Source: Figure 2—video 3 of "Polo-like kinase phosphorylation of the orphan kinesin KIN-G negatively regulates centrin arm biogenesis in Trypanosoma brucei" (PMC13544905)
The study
KIN-G is a microtubule motor protein of the parasite T. brucei. The authors ask whether the kinase TbPLK acts on KIN-G, and whether this changes how the motor works in the test tube and in cells.

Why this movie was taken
It is one condition of a cell-free microtubule-binding and -gliding assay, alongside KIN-G alone and KIN-G with active TbPLK. Purified recombinant KIN-G was pre-incubated with TbPLK K70R, a kinase-dead mutant, and ATP for 7 min at 37°C, then settled on a glass coverslip in a flow chamber. Rhodamine-labelled, Taxol-stabilised microtubules made from porcine brain tubulin (red) were then added with ATP; the proteins on the glass are not labelled. Single panel, confocal microscope, one image every 5 s; the printed clock (apparently min:s) runs from 02:00 to 09:00. The caption gives a 10 µm scale bar.

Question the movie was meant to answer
In the presence of the kinase-dead TbPLK, do microtubules attach to the KIN-G-coated surface, and do they move, and how?

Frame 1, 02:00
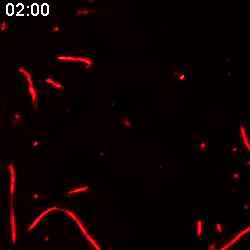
This is a gliding assay, which turns the kinesin's usual arrangement upside down. KIN-G sits unlabelled on the glass, and its motor heads should grip rhodamine-labelled microtubules arriving from solution. In a kinesin, ATP binding and hydrolysis drive cycles of gripping, stepping and release. A motor fixed to glass cannot walk away, so its steps push the filament along instead: a plus-end-directed motor drives a microtubule with its minus end leading. Taxol blocks tubulin loss, so a filament that shifts should be transported or diffusing, not growing or shrinking. TbPLK K70R cannot transfer phosphate, so KIN-G should remain unphosphorylated by it. The condition therefore tests whether the kinase protein merely being present disturbs the motor, as opposed to its catalytic activity.

At 02:00 microtubules have already reached the surface. About ten filaments, from short pieces to long ones, lie in sharp focus along much of their length, which fits capture by KIN-G, although one frame cannot exclude nonspecific sticking. The long arched microtubule is probably held at several points, since a stiff, Taxol-stabilised polymer would tend to straighten if free. The small spots are probably very short fragments, tubulin aggregates or filaments touching by one end. The filaments carry no polarity mark, and whether they are gliding cannot yet be judged.

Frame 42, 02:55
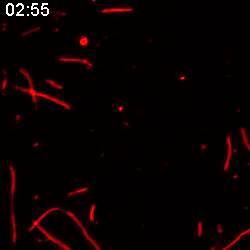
KIN-G is both capturing new microtubules and moving several of them. The clearest case lands beside the curved filament by 02:20, then slides lengthwise across it, covering about 40% of its own length between 02:25 and 02:55. Its two ends advance equally and its length holds, so this is transport, not tubulin exchange. Steady motion along one axis also argues against diffusion, and because neighbours stay put, against stage drift. KIN-G heads are probably stepping on it in relay, so kinase-dead TbPLK does not abolish motor activity. Without polarity marks, this movie cannot show the direction of stepping; in an earlier assay with marked minus ends, KIN-G stepped toward plus ends (PMC11633155).

A filament at the top edge also shifts lengthwise until about 02:35, then nearly stops. A fainter stretch ahead of it separates by 02:40 and glides on alone, either a broken piece or a second microtubule. Other newcomers glide along the left edge and near the right edge, and one settles under the arch.

The arched and long straight microtubules, and most short ones, stay fixed. Inactive motors or nonspecific sticking may pin them, so binding alone does not ensure gliding.

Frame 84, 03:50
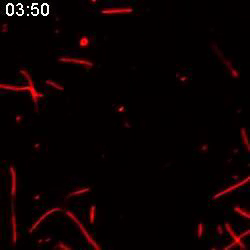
KIN-G now carries several microtubules across the glass. The clearest one, near the right edge, travels over two of its own lengths by 03:50 at a fairly steady pace. It keeps its length while its bend changes repeatedly. Probably its free leading tip wobbles before the next motor catches it, and the rest follows that path. It ends lying across another microtubule without having stalled.

The earlier glider, moving at only about half that pace, becomes pinned. Its front leaves view, but by 03:35 its body kinks against the curved filament while its rear still advances. By 03:40 the rear has stopped just short of the crossing, where it remains. Probably the front snagged out of view while motors behind kept pushing, until they too were blocked; the crossing itself may also hold it. So a microtubule can pass from gliding to pinned.

The one under the arch withdraws away from it. The gliders' divergent directions exclude bulk flow and fit motors reading each microtubule's own polarity.

Capture continues too. A long microtubule, partly out of focus at 03:30, settles flat by 03:40 while gliding away, and another appears to be touching down at 03:50. The arch and several short filaments remain pinned.

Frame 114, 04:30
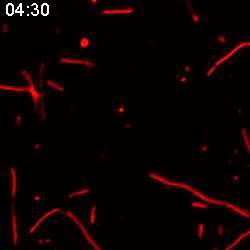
KIN-G is now driving long-range gliding. A long microtubule enters from the right edge, its leading tip advancing steadily while its body snakes behind. The bends stay in place on the glass as the filament slides through them, supporting my earlier idea that the tip picks the route from motor to motor and the rest follows. Its rear is out of view, but Taxol makes such rapid growth implausible. A short microtubule beside it glides the same way at nearly the same pace, with both ends advancing. This fits kinesin gliding in other assays, where the motor's stepping rate, not filament length, usually sets speed.

The straight neighbour meanwhile withdraws the opposite way, and another filament enters higher up.

The microtubule I described as touching down never flattens. It leaves lengthwise, sharp only at its trailing end, perhaps carried by few motors. A similarly dim one travels up to the crossed filaments. The arch remains pinned.

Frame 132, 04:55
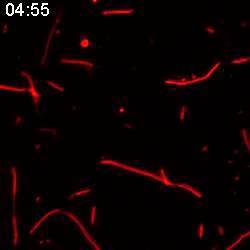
KIN-G keeps transporting microtubules steadily, and its pull now appears to break one. Near the upper right, a gliding microtubule's leading tip kinks sharply at 04:40 beside two spots, one fixed and one a tiny fragment that itself drifts in and halts there between 04:30 and 04:45. By 04:45 a short piece has separated and glides onward, while the remaining filament bends onto a new path. The two together roughly match the filament's previous length, so breakage is likely: motors probably pulled tip and body along diverging paths, perhaps aided by an obstacle. A short microtubule hidden beneath the tip is less likely but possible.

The long microtubule's rear entered view by 04:35, and both ends then advance equally, confirming transport rather than growth. Its short companion swings toward it and crosses it by 04:55 without stopping either filament. With few motors holding it, a short filament can probably pivot easily.

The dim filament does not stop at the crossed microtubules but glides past at a similar pace. The arch stays pinned.

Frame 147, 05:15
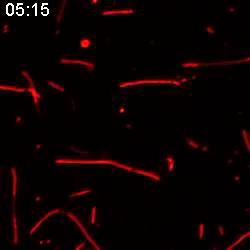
KIN-G keeps pushing microtubules of different lengths at much the same pace. The long central microtubule, the one that broke, and a filament entering behind it each cover similar distances, while their routes diverge. Shared speed fits gliding set by motor stepping. The entering filament carries a bright front segment that travels with the tip at constant length. This is probably more heavily labelled lattice or an overlapping second microtubule, and serves as a natural mark that the polymer itself slides.

The shortest filaments turn more sharply. The broken-off piece, now dimmer, curves away and advances somewhat more slowly, probably held by fewer motors. The short companion comes clear of the long microtubule and makes a U-turn: its tip slows briefly by 05:05, swings over into a tight hook by 05:10, and by 05:15 the body has come round to point almost back the way it came. From 05:05 tip and rear both keep advancing along the curve at close to the usual pace, so this is steering rather than a stall. Its free tip was probably caught by motors on a new line, which kept reading the same polarity. The arch remains pinned.

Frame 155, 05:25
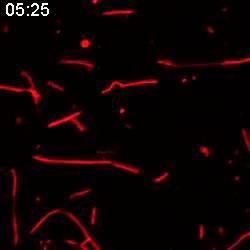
KIN-G's pushing now visibly buckles a microtubule. The one that broke earlier keeps its straight form until 05:20, then by 05:25 its tip lags while its rear advances at the usual pace, and a sharp wave forms just behind the tip. Its contour length is conserved, so the lattice is compressed, not lost. The front has probably snagged, perhaps on an inactive motor, while active motors behind keep stepping. The short companion differs: having completed its U-turn without stalling, it straightens and glides away. The broken-off piece runs up to a stationary spot and stops there by 05:25, perhaps caught by an inactive motor.

The long central microtubule slides on through its fixed bend. The entering filament brings in a second bright stretch behind a dim middle, all moving together, which favours unevenly labelled lattice, perhaps microtubules joined end to end.

Another microtubule lands by 05:20 between the crossed and long central filaments. By 05:25 a side arm appears there, either its bent or broken rear or a second arrival. The arch remains pinned.

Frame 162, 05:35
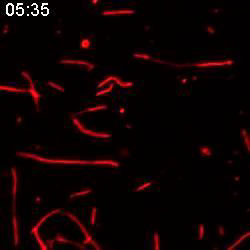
KIN-G's pushing has now probably snapped the buckled microtubule. Its rear keeps advancing while the tip barely moves, so the wave steepens by 05:30. By 05:35 a short front piece lies beside a longer rear piece that has its own leading tip. Their combined length matches the earlier contour, favouring fracture at the sharpest bend over tubulin loss. Active motors behind a snag can apparently compress a lattice until it breaks.

The newly landed pair also resolves. I treated the side arm as a possible rear, but it is the front: it lengthens as the opposite arm shortens, so one microtubule glides around a fixed bend. The other arm departs separately in a similar direction, either as a second filament or a broken piece.

The unevenly labelled filament's rear enters view; its segments keep their spacing, supporting a single transported unit. Two more microtubules enter from below, one reaching the still-pinned arch.

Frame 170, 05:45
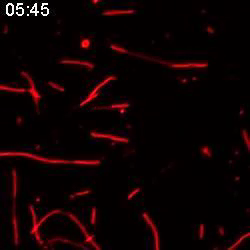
KIN-G has freed both pieces of the broken microtubule, and each now glides at the usual pace. The short front piece, stalled at 05:30, advances steadily. The longer piece loses its wave by 05:40, keeping only a hooked rear, and is nearly straight by 05:45 as it draws alongside. Fracture probably relieved the compression: the new front can follow its own motors, and the elastic lattice straightens along the route. So the snag was temporary, and the motors still work after the break.

The newly landed filament's rear has cleared the fixed bend, confirming that one microtubule slid around it. Its tip hooks at 05:40 but has straightened by 05:45, so a sharp bend need not end in breakage. Its dim-tailed neighbour runs nearly parallel, opposite to the long central filament.

Of the two lower arrivals, one crosses the pinned arch without stopping, and the other curves onto a new heading as its tip advances.

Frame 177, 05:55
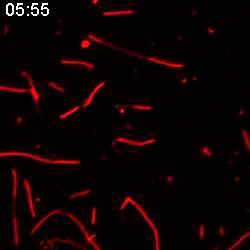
KIN-G now carries the two broken pieces apart, confirming that the buckled microtubule really split. They pull into single file along the same path, and by 05:55 a gap has opened between the rear of the shorter front piece and the tip of the longer one. Each piece therefore has enough motors of its own to keep gliding.

The unevenly labelled filament, its dim-tailed neighbour and the newly landed microtubule cover similar distances, the long central one slightly less, with lengths conserved. The newly landed filament's tip turns onto a new heading by 05:55, probably because a motor captured it while it wobbled, and the body begins to follow.

The sharp V below is probably two microtubules touching rather than a bend: the entering filament's tip advances steadily, while a short microtubule slides down to meet it and matches the length of the V's short arm.

The filament crossing the arch has glided clear, leaving the arch pinned.

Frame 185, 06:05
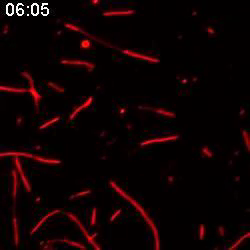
KIN-G pulls apart the V I described, confirming it as two microtubules that met rather than one bent filament. By 06:00 the short one glides away from the junction, while the long one's tip passes the meeting point without slowing. The contact therefore was not a stable bond, and surface motors drove each microtubule along its own axis.

The broken pieces also separate further. The gap widens by 06:05 because the longer rear piece lags slightly, and its tip leaves the front piece's route. It probably met a different set of motors, so a shared track is not fixed by the surface.

The newly landed microtubule straightens as its body follows its tip onto the new heading, while its dim-tailed neighbour turns toward it. The filament that crossed the arch now reaches the long central one at full pace; whether it will cross is not yet visible. The arch holds its shape, although its apex dims, too slightly to call a break.

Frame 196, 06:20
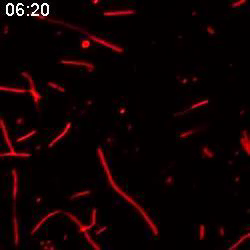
KIN-G drives one microtubule straight across another without a visible stall. The filament that crossed the arch passes over or under the long central one at 06:10, and only its rear remains at the contact by 06:20. Meanwhile the central filament withdraws sideways at its own pace, covering about two-thirds as far, so neither traps the other and gliding speeds are not uniform.

The longer broken piece flexes, then glides farther than the shorter one on a diverging path, so its earlier lag was temporary. The long lower microtubule turns its tip onto a new heading by 06:10. Its body follows through a bend that stays in place, and its rear enters view.

The dim-tailed filament turns away from the newly landed one rather than meeting it. The latter's front fades while its rear advances, probably because the front has lifted from the surface, beyond motor reach. The V's short partner has probably reached the still-pinned arch, where it makes its upright neighbour look hooked.

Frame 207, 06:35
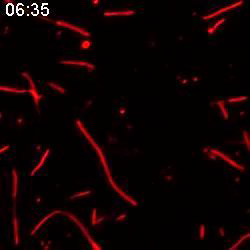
KIN-G recaptures the newly landed microtubule's front, supporting my guess that it had lifted off. By 06:25 the filament is sharp again on a new heading, then glides steadily along it. A free tip evidently can wander until motors on a different line bind it.

Most gliders cover similar distances over these 15 s, so the central filament's lag was not general. The long lower microtubule slides through its fixed bend, its rear retracing the same path. The dim-tailed one passes a short microtubule on a very different heading. Two microtubules glide in parallel at the upper right; the shorter, not visible at 06:25, probably just landed. The broken pieces keep diverging.

At the arch, the upright neighbour loses its apparent hook as a bright overlap slides down the arch's right limb, probably the V's short partner using surface motors beside it. A different short microtubule, held across that limb since about 05:20, has come free and glides away past the upright, so pinning can be temporary. A faint patch by the upright's base at 06:35 may be another microtubule settling. The arch's dim apex is continuous again, so it had not broken.

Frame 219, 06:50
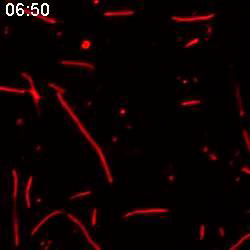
KIN-G still pushes long and short microtubules over broadly similar distances, and their routes now diverge. The long lower one shows steering best: its front keeps a nearly straight course while its rear slides out through the lowest fixed bend. Both ends advance about equally. By 06:50 its tip touches a stationary short filament; whether it crosses is not yet visible. To its left, a shorter microtubule covers nearly the same ground as its tip turns and its body follows.

The short upright filament near the right edge turns more sharply. It hooks at 06:40, then is straight by 06:45 and glides away almost at right angles, probably because motors on another line caught its tip. At the upper right, the parallel pair separates, so the motor surface imposes no common direction.

A microtubule appears beside the arch by 06:40, probably having just settled, and glides away along the same line as the short one that came free there. It overlaps and overtakes that slower filament, whose end shows as a second prong at its rear by 06:45. The arch keeps its overall shape, although a narrow gap shows at its apex; similar dimming reversed earlier, so breakage is unproven.

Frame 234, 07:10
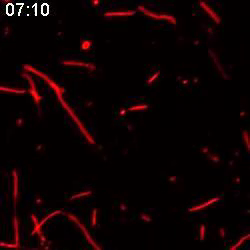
KIN-G keeps most mobile microtubules gliding, each at its own pace. By 06:55 the microtubule right of the arch pulls clear of the short one it was overtaking. The curved rear it seemed to have was therefore the short filament: the longer one keeps its length without it, and the short one matches the piece that was already gliding before they overlapped. This was separation of two filaments, not breakage. The short one barely advances at first, then speeds up, perhaps as it leaves a poorly active patch of motors.

At the upper right, another microtubule kinks sharply by 07:00 yet survives. The kink stays put on the glass while the body slides through it, and the filament emerges nearly straight at about its original length, so sharp bending does not ensure breakage.

The long lower microtubule passes the stationary short filament without stopping, its tip steering onto a shallower heading. Both ends advance equally, covering roughly four-fifths as much ground as nearby short gliders, perhaps because it meets more inactive motors.

A short microtubule now crosses the pinned arch, whose apex again looks continuous, arguing against breakage.

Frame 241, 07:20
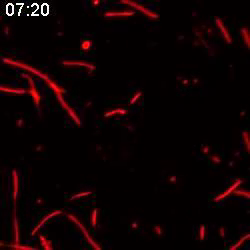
KIN-G moves even the shortest pieces. Two spot-sized fragments right of the arch drift steadily the same way, covering about two-thirds to four-fifths as far as nearby short gliders. One of them is the short microtubule that was just overtaken, which now shows only as a spot, perhaps because part of it has lifted or turned away from the glass. So some of the spots I took for fragments or aggregates are probably real microtubules, engaging very few motors.

Small obstacles seldom stop gliding. A short microtubule rides over a stationary spot by 07:15 and continues, bent across it, by 07:20. The long lower microtubule slides through its bend beside the stationary short filament, both ends advancing equally. The kinked filament at the top straightens as it glides on, fitting elastic recovery.

The dim microtubule near the upper right shifts lengthwise at 07:15, then fades to faint patches, probably lifting off the motors. Another enters from the right edge and meets a passing glider; whether they cross is not yet visible.

The short microtubule has cleared the arch, which stays pinned. Another glides in across the base of the pinned upright filament.

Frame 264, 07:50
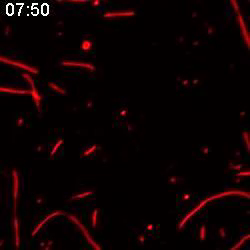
KIN-G carries microtubules in and out past pinned ones without dragging those along. The long lower microtubule slides off the short filament it was crossing, which is left behind in the same place and orientation. The short one was therefore held by the glass, probably through inactive motors or nonspecific contact, while motors nearby pushed the long one. The two short gliders pass in turn over the same stationary spot and cover about the same distance as the long microtubule. That weakens my suggestion that it was slower because it met more inactive motors.

At the right edge, the entering microtubule passes the outgoing glider without stopping, then sweeps in as a long curve behind its tip. Higher up, two microtubules pass in opposite directions along nearly the same line, fitting transport set by each filament's own polarity.

One of the two drifting fragments stops after 07:30, perhaps caught by an inactive motor. The arch remains pinned, its apex continuous.

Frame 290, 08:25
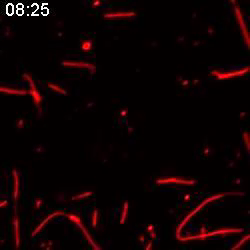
KIN-G steers a long microtubule through a hairpin without breaking it. The curved filament that swept in from the right edge turns its tip sharply by 08:00. By 08:25 the front runs almost back toward its own rear, which has just come into view. The bend stays in place while the body follows, so the heading reverses without the leading end changing. The motors probably did not reverse: a wandering tip found others, which still read the same lattice polarity. The front also crosses the pinned upright filament without dragging it along.

Below the right-edge filament, another microtubule glides in, keeps its length once fully in view and passes over a stationary spot. Higher up, a third enters by 08:10, and its tip kinks by 08:25; whether it will straighten or break is unclear.

The two short gliders part. One crosses the pinned upright filament and leaves; the other curves round onto the arch, where a bright overlap suggests it is running along that filament. The arch stays pinned.

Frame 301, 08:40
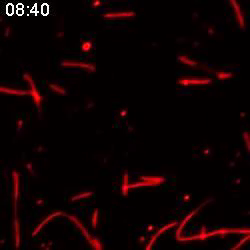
KIN-G draws apart two microtubules that entered together at the upper right. What I called a kinked tip now looks like two overlapping leading ends: from 08:30 both branches of a fork advance at once, and by 08:40 the shorter filament glides clear. Breakage of one filament would not readily give two advancing tips on one body. The other branch stays joined to a bright rear by a dim stretch, perhaps weakly labelled or lifted off the motors.

The long filament's rear follows its front toward the hairpin, whose bend stays fixed, and another microtubule enters from below to reach it. The bright overlap slides steadily down the arch's right limb, supporting a short glider running along it while the arch stays pinned.

Below centre, a horizontal glider reaches an upright one moving at right angles. The side arm at its rear is probably a new arrival, since its own length is already accounted for. A spot-sized fragment near the left edge keeps pace with longer gliders, so tiny size need not mean slow transport.

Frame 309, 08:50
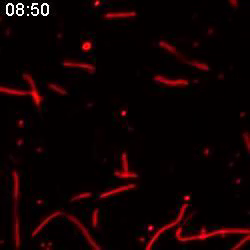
KIN-G resolves the tangle below centre into three independently driven microtubules. The side arm was indeed a separate filament: it keeps its length and glides parallel to the longer horizontal one, covering nearly the same distance. By 08:50 the longer one has passed the upright filament and the shorter is crossing it. The upright moves at right angles over roughly two-thirds as much ground, so contact slows it at most modestly.

At the upper right, the filament's two bright ends and dim middle advance together. This favours weak labelling over lift-off, since the dim stretch travels with the lattice. Its shorter neighbour keeps pace, then bends at its tip.

The microtubule from below steers steeply upward beside the hairpin's trailing limb, perhaps deflected by it or caught by other motors. That limb has dimmed to a faint streak; its end lies where steady gliding would put it, so the tail has probably lifted rather than broken.

The overlap leaves the still-pinned arch's visible limb, and the left-edge fragment keeps gliding.

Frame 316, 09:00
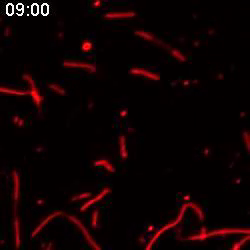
KIN-G is still capturing and driving microtubules as the movie ends, seven minutes after its first frame. Below centre, the short horizontal glider clears the upright one and turns upward, while its longer companion kinks at 08:55, turns downward and straightens, so they no longer run parallel. The upright filament keeps its slower pace even once free, so contact was probably not what slowed it.

The microtubule from below sweeps its tip through a second hairpin beside a stationary spot, its body following. The spot may have deflected it, or other motors caught it. The first hairpin empties as the long filament's rear slips out, faint at its end, supporting lift-off rather than breakage. At the upper right, both filaments keep length and pace, one still with its dim middle. The tiny left-edge fragment keeps up too.

The arch stays pinned. With kinase-dead TbPLK, then, KIN-G binds and glides microtubules; whether as well as KIN-G alone requires that control.

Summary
KIN-G, fixed to the glass, captures microtubules and pushes them lengthwise, presumably through ATP-driven stepping. About ten filaments lay on the surface at 02:00. Several were sliding by 02:55, and gliding was widespread from 03:50 to 09:00; the few early gliders were slower than later ones. Filaments kept their length as both ends advanced, so this was transport rather than tubulin exchange. Their directions differed, which excludes bulk flow and fits motors reading each lattice's own polarity.

The leading tip usually set the route: it swung onto new motors, and the body followed through bends that stayed fixed on the glass, including hairpins at 05:10, 08:25 and 09:00. Long and short filaments moved at similar pace, and many crossed others without stopping. When a tip probably snagged, motors behind it kept pushing; one filament buckled at 05:25 and split by 05:35, both pieces then gliding on. Meanwhile the arch and several other filaments stayed pinned, holding roughly half the labelled signal at any moment. A slow glider joined them at 03:40.

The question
Yes: with kinase-dead TbPLK, microtubules attach to the KIN-G-coated surface, and many glide persistently along their own axes in varied directions, while others stay fixed. Attachment shows from 02:00. Gliding shows in the crossing filament (06:05–06:20), the long lower filament (06:05–07:50) and those still moving at 09:00.

The companion movies help. KIN-G alone also glides: assuming equal scale, one movie matches this pace with many pinned filaments, while another is about a fifth faster with almost none pinned. This condition therefore looks within the KIN-G-alone range. After pre-incubation with active TbPLK, almost no microtubules are held, pointing to kinase activity rather than the kinase's presence, though each movie is a single field.

Mechanism is only partly answered here. This movie has no polarity marks, ATP-free control or no-motor control; in earlier work, KIN-G stepped toward plus ends and lost motility with a non-hydrolysable ATP analogue (PMC11633155).

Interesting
1. Pinned and gliding microtubules coexist, and filaments switch: one glider becomes pinned at 03:40, and a short one held at the arch comes free by 06:20. Inactive and active KIN-G may be interspersed. The switching is certain, its cause is not. No-motor surfaces, varied motor density and ATP withdrawal would separate inactive motors from nonspecific sticking.

2. KIN-G probably generates enough collective force to buckle and break microtubules (05:25–05:35). I am fairly confident of this break, less so of the one at 04:45. Kinesin-driven buckling breaks microtubules at sharp bends in another assay (PMC13159159), but photodamage could also weaken the lattice. Varying motor density and illumination, with faster imaging, would test this.

3. Some gliding filaments have bright ends and a dim middle that move as one (05:15–06:05, 08:40–09:00). They are probably unevenly labelled, perhaps joined end to end. I am confident they travel as units, unsure how they arose. Mixing two differently labelled microtubule stocks before the assay would reveal joining.

